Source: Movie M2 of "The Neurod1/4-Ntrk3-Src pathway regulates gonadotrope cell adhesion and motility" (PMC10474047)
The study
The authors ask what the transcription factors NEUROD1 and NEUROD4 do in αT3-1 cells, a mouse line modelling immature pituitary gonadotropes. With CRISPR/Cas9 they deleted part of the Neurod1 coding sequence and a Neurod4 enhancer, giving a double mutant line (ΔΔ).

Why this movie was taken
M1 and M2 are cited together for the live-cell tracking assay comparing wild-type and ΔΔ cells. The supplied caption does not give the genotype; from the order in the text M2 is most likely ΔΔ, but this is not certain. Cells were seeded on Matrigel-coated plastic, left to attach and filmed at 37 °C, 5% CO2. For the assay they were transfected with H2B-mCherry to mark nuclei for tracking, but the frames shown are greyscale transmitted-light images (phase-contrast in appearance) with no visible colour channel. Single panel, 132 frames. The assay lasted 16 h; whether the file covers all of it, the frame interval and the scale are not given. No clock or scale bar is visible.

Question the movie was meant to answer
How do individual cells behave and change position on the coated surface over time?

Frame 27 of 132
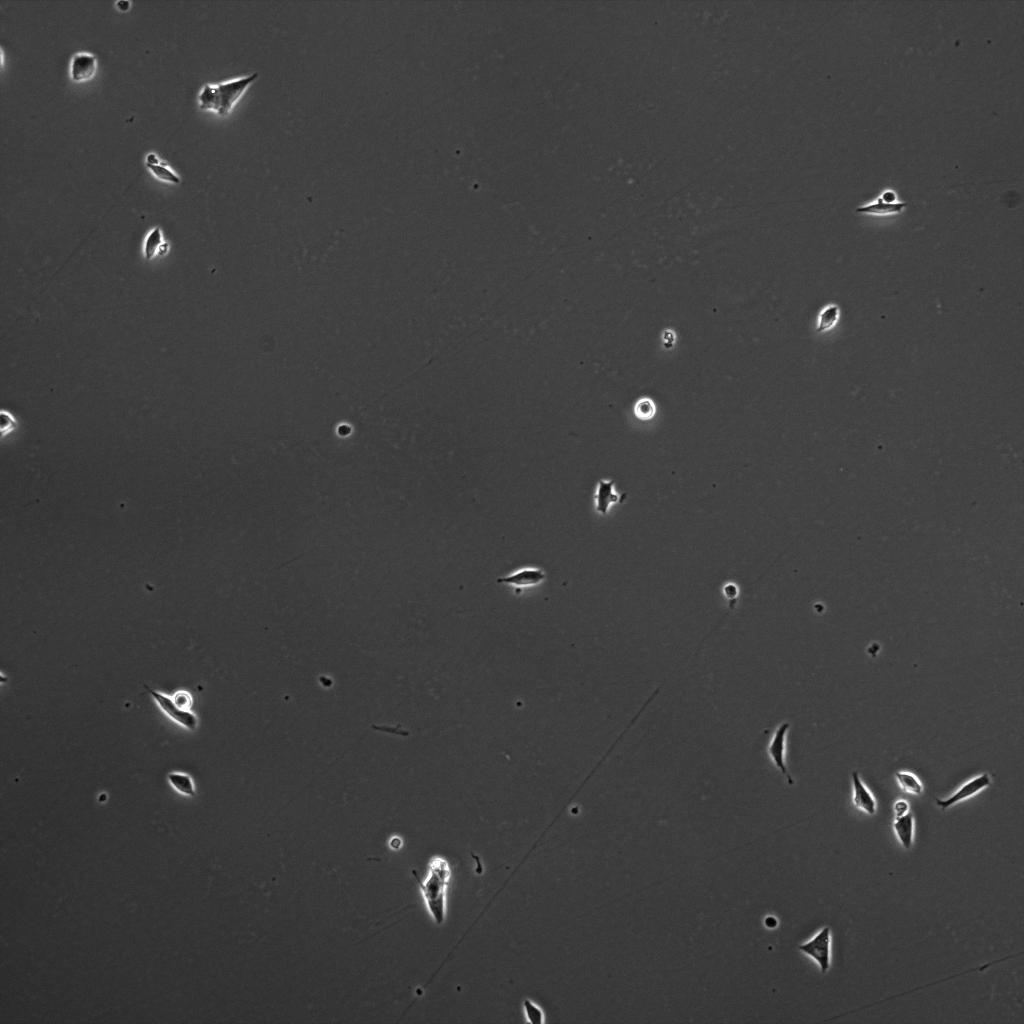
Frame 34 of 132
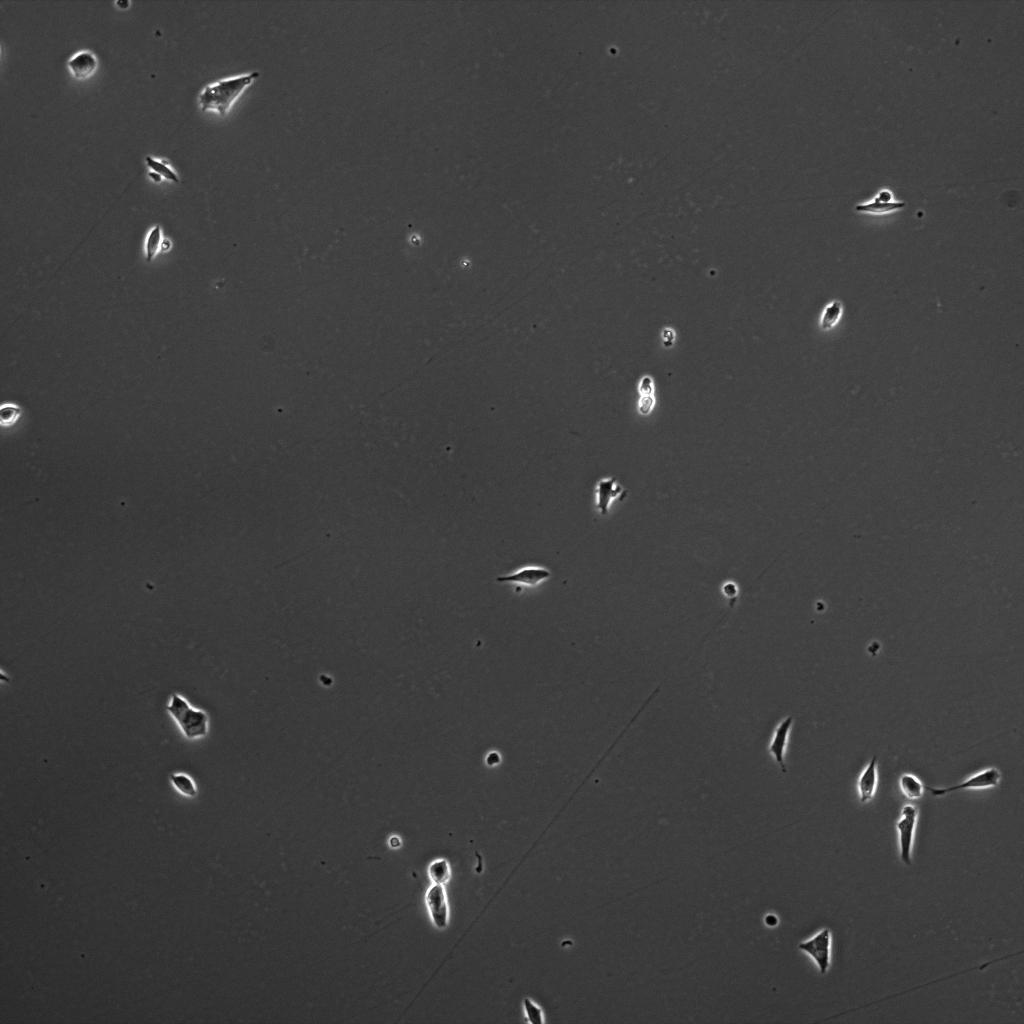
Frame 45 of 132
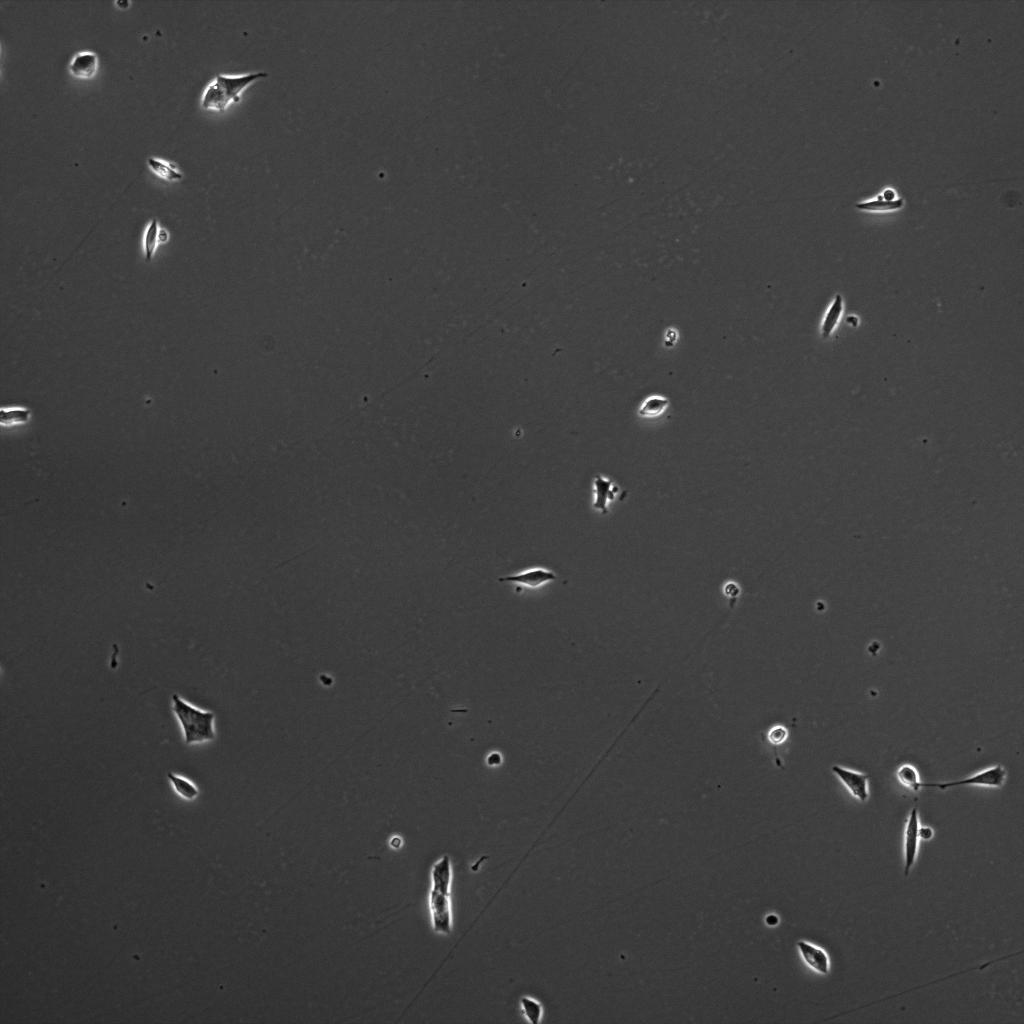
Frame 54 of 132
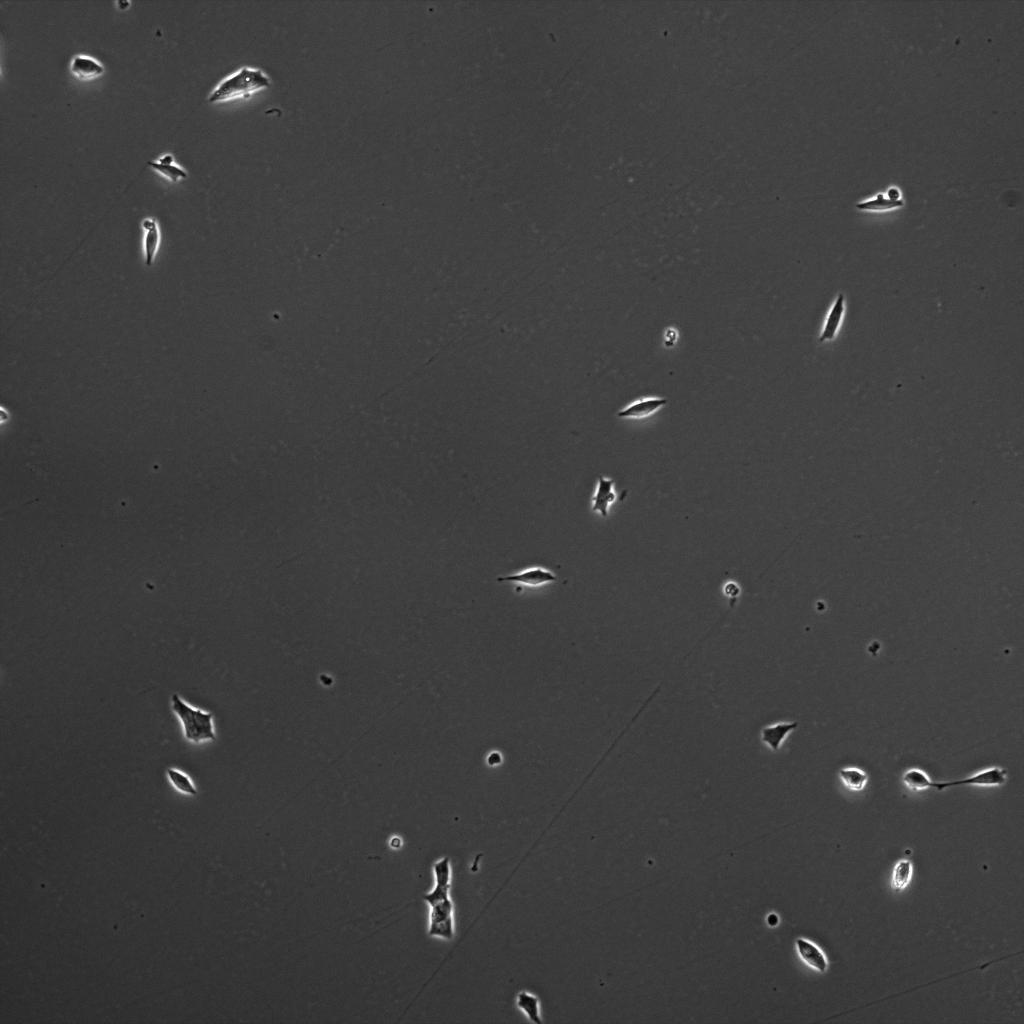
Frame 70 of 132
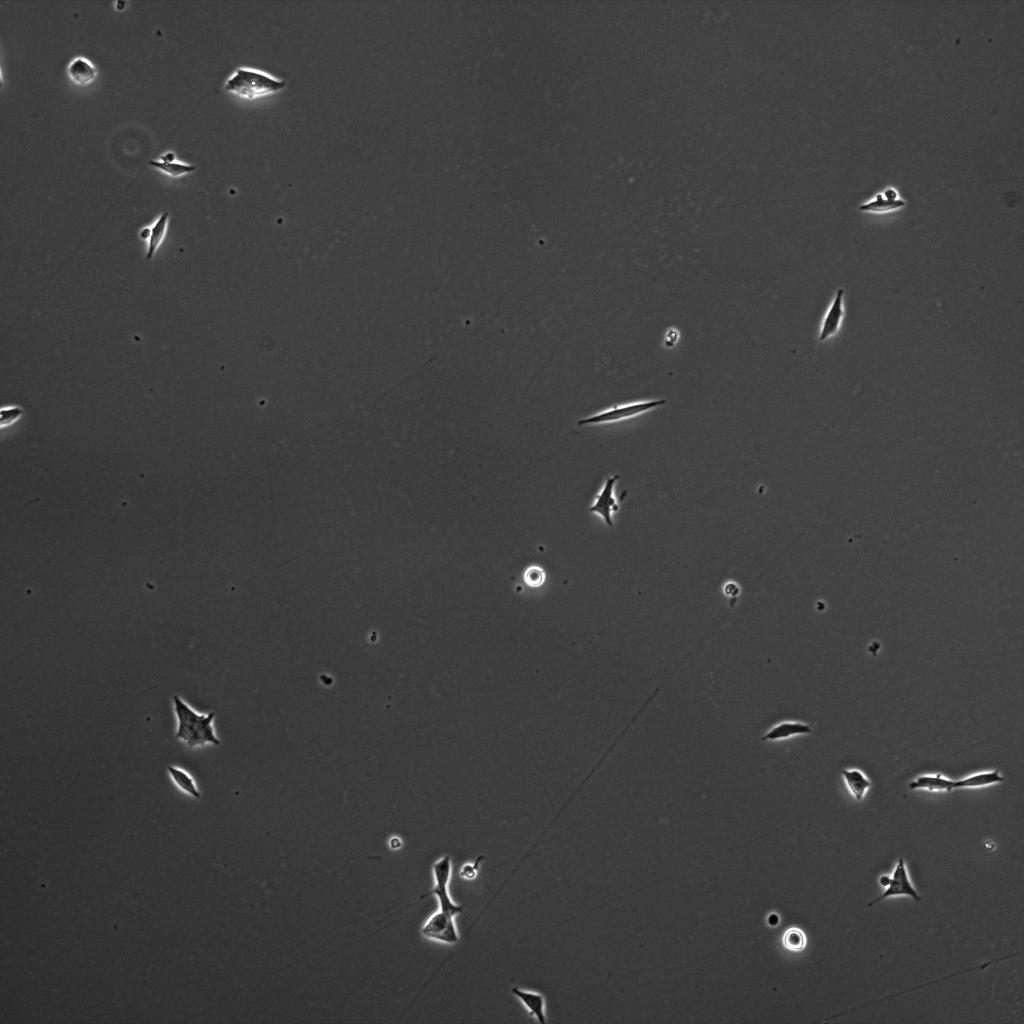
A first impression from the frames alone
A repeated nine-frame schedule from rounding to two lobes, followed by re-closure. Seen (frames and earlier notes): four well-separated cells round up, show two joined lobes nine frames later (25/34, 70/79, 88/97, 98/107), and look single again within about three frames. Loss of adhesion alone would not be expected to run on a fixed clock; the near-bottom cell and a lower-right spindle round for other durations and show no lobes. Inference: these are mitoses that reach furrowing and then regress, probably before a stable midbody forms, leaving binucleate cells. The events are spread across the movie, so no single disturbance explains them. A similar event was noted in M1, so it may reflect the αT3-1 line, H2B-mCherry transfection or illumination rather than loss of NEUROD1/4. Nuclear outcome is not visible, and the upper-left event could hide daughters.

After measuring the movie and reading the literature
Dividing cells pinch, then become one again
In these films a few mouse pituitary-type cells round up, pinch into two lobes about an hour later and then close back into one body, which looks like failed cell division; the nuclei that would prove it are not visible, and one cell in the other film does the same.

A dividing cell normally lets go of its surroundings, becomes a ball, pinches across the middle and separates. A few cells here do the first three steps and then undo the third. The nuclei, which would settle the matter, are not in the files, so what follows rests on shape.

All four sequences named by the first reader are there. The cleanest is the cell above the centre of M2: a spindle at frame 24, a ball at 25, a figure-eight at 34, single again at 37, then one spindle to frame 132. Its bright area is 464-510 px before lobing, 702 px when lobed and 529-552 px after, which argues against one daughter hidden behind the other. A matching isolated cell in M1 rounds at 46, shows two equal lobes at 53-54 and is single at 57, with areas of about 465, 584 and 433-487 px; it then re-spreads as one cell. These two cells pass every shape test available.

The other M2 cases are weaker. The middle cell lobes at 79 and closes, but stays round and falls to 0.75-0.93 of its earlier area, so stacking or death is not excluded. The upper-right cell carries debris and stays round. The upper-left and lower-left cells each overlap another body. The bottom cell rounds for about 40 frames without a clear furrow.

The 'fixed clock' fails: intervals are 9, 9, 9, 9 and 13 frames in M2 and 7 in M1. If the file spans 16 h, nine frames is about an hour, ordinary for rounding to furrowing.

My reading is furrow regression: likely (0.8) in two cells, less certain in the rest. Binucleation is inferred. I saw no completed division in M2, but about five attempts give no rate. One clear M1 cell shows that the event is not exclusive to M2; it cannot show equal rates, and the genotypes are inferred. Light, electroporation, sparse attachment and the line itself are all untested.

The paper reports motility only. Figs 3 and 6 and S4, which show this assay, and Figs 4, 5 and S2 plot no division outcome. The nearest paper opened, PMC11090133, describes regression with normal timing in human hepatocyte organoids; fibroblasts fail cytokinesis on weak adhesion (PMC4571092), and FAK block fails later, at the bridge (PMC5058720). What remains new is a sighting in αT3-1 cells. The test is simple: score the H2B-mCherry channel already recorded.

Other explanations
(a) Two completed daughters re-stacked or overlapping: about 0.1 for above-centre and M1 (area and re-spreading); about 0.2 for middle and upper-right; about 0.4 for upper-left and lower-left.
(b) Completed division then fusion: about 0.05; no separation or long bridge is seen in the clear cells.
(c) Blebbing or dying cells: about 0.05 for the two that re-spread; about 0.2 for middle and upper-right, which stay round, with shrinkage in the middle cell.
(d) Floating cell landing on an attached one: occurs in M1 f82-83; excluded for above-centre, middle and the M1 f46-57 cell, which are alone before and after.
(e) Caused by NEUROD1/4 loss or low c-Src activity: about 0.15. One clear M1 case speaks against exclusivity only; a difference in rate cannot be tested with these counts. FAK inhibition in fibroblasts fails later, with a persistent bridge (PMC5058720).
(f) Fixed timer: not supported, intervals 7-13 frames; ordinary time from rounding to furrowing suffices.

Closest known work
Nearest opened: PMC11090133 (passages). Human hepatocyte organoids furrow with normal timing, then regress; 5-8% of M phases give binucleate cells. Same: regression after apparently ordinary timing. Differs: cell type, programmed endomitosis, midbody forms, nuclei imaged.
PMC4571092 (passages): fibroblasts on soft gels or in suspension fail cytokinesis (about 23% on soft gels; 10T1/2 31% in suspension), after the bridge forms.
PMC5058720 (passages): FAK inhibition blocks abscission in BJ fibroblasts; furrowing itself is adhesion-independent.
PMC10620154 (passages): strong illumination prolongs mitosis in RPE1; the passages returned do not show cytokinesis failure, so light is a lead only.
Not opened: PMC5412395, PMC9791049. One search on αT3-1/gonadotrope cytokinesis failure returned nothing on this line.
What is left as new: only the sighting in αT3-1 cells, in 2 clear cells.

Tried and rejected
- First crops were misplaced (sheet header not subtracted); unused.
- Low-threshold segmentation merged debris (middle and bottom cells); replaced by a bright-body threshold, which still gives an outlier at middle f73 and noisy upper-right values, and found nothing for the drifting M1 body because the start position I gave it was wrong.
- M1 f80-112: a rounded cell lands on another, they form one mass, and two cells part at f112. Two in, two out; not counted either way, though a hidden division or regression is possible.
- M1 upper-left cluster f69-96: too crowded.
- M2 lower-right pair joined by a strand at f40-64 becomes one elongated body by f76: overlap or fusion, not scored.
- Nuclei are unreadable in phase.
- Light as a cause: no evidence found in the passages read.
- The 'fixed clock' is rejected.

